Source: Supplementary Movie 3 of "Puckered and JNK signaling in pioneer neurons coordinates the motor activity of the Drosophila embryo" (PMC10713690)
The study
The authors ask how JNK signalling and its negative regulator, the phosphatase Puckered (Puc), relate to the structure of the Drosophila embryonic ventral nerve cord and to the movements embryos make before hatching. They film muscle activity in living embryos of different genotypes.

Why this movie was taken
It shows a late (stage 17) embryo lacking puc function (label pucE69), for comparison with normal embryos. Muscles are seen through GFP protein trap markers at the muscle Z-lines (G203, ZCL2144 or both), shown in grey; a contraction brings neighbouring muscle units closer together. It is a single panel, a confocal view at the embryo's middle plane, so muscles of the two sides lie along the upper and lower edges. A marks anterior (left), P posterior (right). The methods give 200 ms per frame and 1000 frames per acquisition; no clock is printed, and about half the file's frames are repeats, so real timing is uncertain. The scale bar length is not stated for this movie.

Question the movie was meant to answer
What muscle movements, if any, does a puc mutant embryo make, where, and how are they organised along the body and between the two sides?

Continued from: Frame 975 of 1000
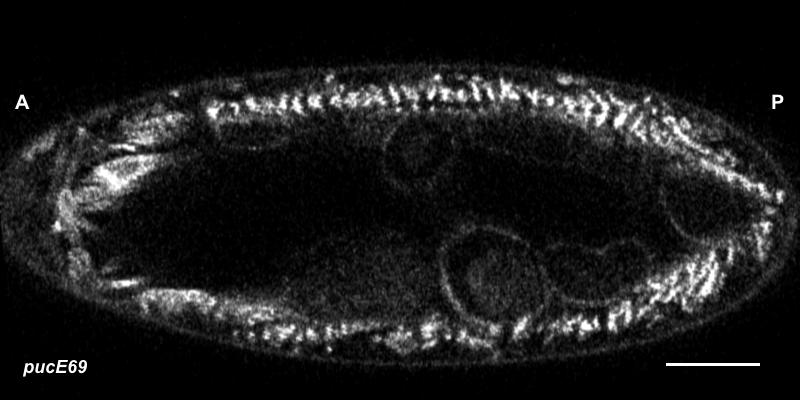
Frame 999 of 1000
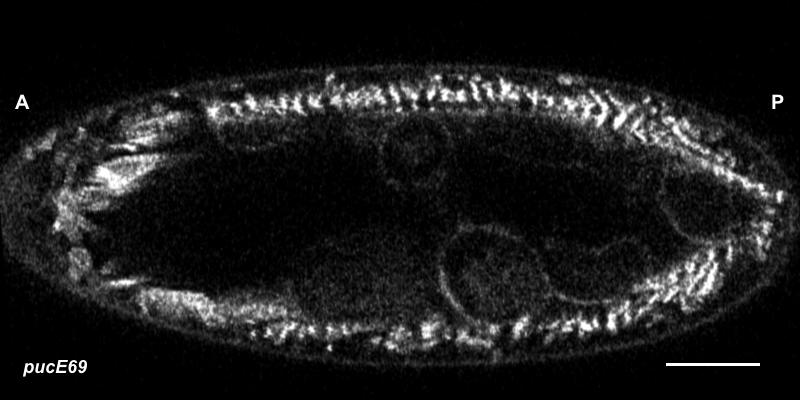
The midbody muscle rests as the recording ends, but other units on the broken flank still make small movements. The rear end of the band behind the head pulls inward around 975–985, with a dark space beneath it, and lowers again by the end, when its outline thickens toward the body wall. The unit just anterior to midbody lifts partly between about 987 and 997 and drops back in the last frames. Both look like weaker versions of earlier contractions, though fibres tilting through the optical section may contribute. The gut profiles are nearly back where they began.

Across the movie, this puc mutant has contractile, striated muscle that twitches at several places: a few neighbouring units and the band behind the head on one flank, posterior and briefly anterior stretches of the other, and the head on both sides. Neighbouring units sometimes exchange activity, but no wave crosses the body and the trunk flanks rarely move in relation to each other. Poorly linked motor drive could explain this, yet one embryo cannot place the defect in nerve cord, sensory feedback, muscle or mechanics.

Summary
In a normal late embryo, muscles first twitch on their own; nerve-driven bursts follow, initially asynchronous across segments, then partial waves, and finally complete waves of contraction (PMC3631234). This puc mutant has built striated muscle that contracts, but its activity stays local. Whether its nerve cord drives that activity is not visible here.

At a nominal 200 ms per frame (uncertain because of repeated frames), small movements occur throughout. The midbody unit on the broken flank lifts abruptly near frames 25 and 115 (~5 and 23 s), is held and reactivated from 521 to about 645 (~104–129 s), and lifts again repeatedly from 885 to 970 (~177–194 s). The posterior continuous flank bows inward briefly and repeatedly (near 13, 135, 227, 377, 401, 509, 547 and 739). At 159 and 221 (~32 and 44 s) the anterior body on both flanks jerks headward and slowly recovers. From about 669 the band behind the head and units beside midbody join in. Events usually start within a few frames and fade more slowly. Some fibres also tilt through the optical section, but measured shortening near 875 and 947 confirms contraction of one unit.

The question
The movie answers this largely. The mutant makes brief or sustained contractions of about one muscle unit, at scattered places on both flanks, plus bilateral head movements. In normal embryos of the same study, one-sided contractions look the same, so single twitches are not in themselves abnormal; what those embryos also show, and this one does not, is peristalsis along the body. Along the broken flank two neighbouring units exchange activity in both directions (885, 921–931, 947–961), at most a fragment of a wave. Trunk movements of the two flanks are mostly unpaired; one possible left–right sequence occurs near 807–819. Normal embryos also rest between bouts, so this short recording of one embryo cannot show how typical it is, or by itself attribute it to loss of Puc.

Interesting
1. The two neighbouring broken-flank units tend to be in opposite states late in the movie: one lifts as the other sinks. Alternating neural drive or mechanical pull between coupled muscles could explain it. The alternation is moderately convincing, its cause unknown. Calcium imaging in muscle and motor neurons, with and without synaptic silencing, would separate them.

2. The large gut profile shifts tailward when the midbody unit or nearby units contract, and headward on release (for example 523, 631, 679, 885, 917, 953). The correlation with midbody lifting is moderate (about 0.5, against less than about 0.27 expected by chance), with no clear lead. Muscle may displace the gut through the body fluid, or pressure may move both. Fast volumetric imaging while silencing each muscle type could establish the order.

3. Events recur at particular places, about ten at midbody on one flank and at least eight in the posterior part of the other, without recruiting the same level opposite. A few excitable units with weak coupling between them would produce this; a normal early, uncoordinated phase that has persisted would too. Confidence is low to moderate. Following several mutants and controls from first twitches to hatching would distinguish arrest from disruption.

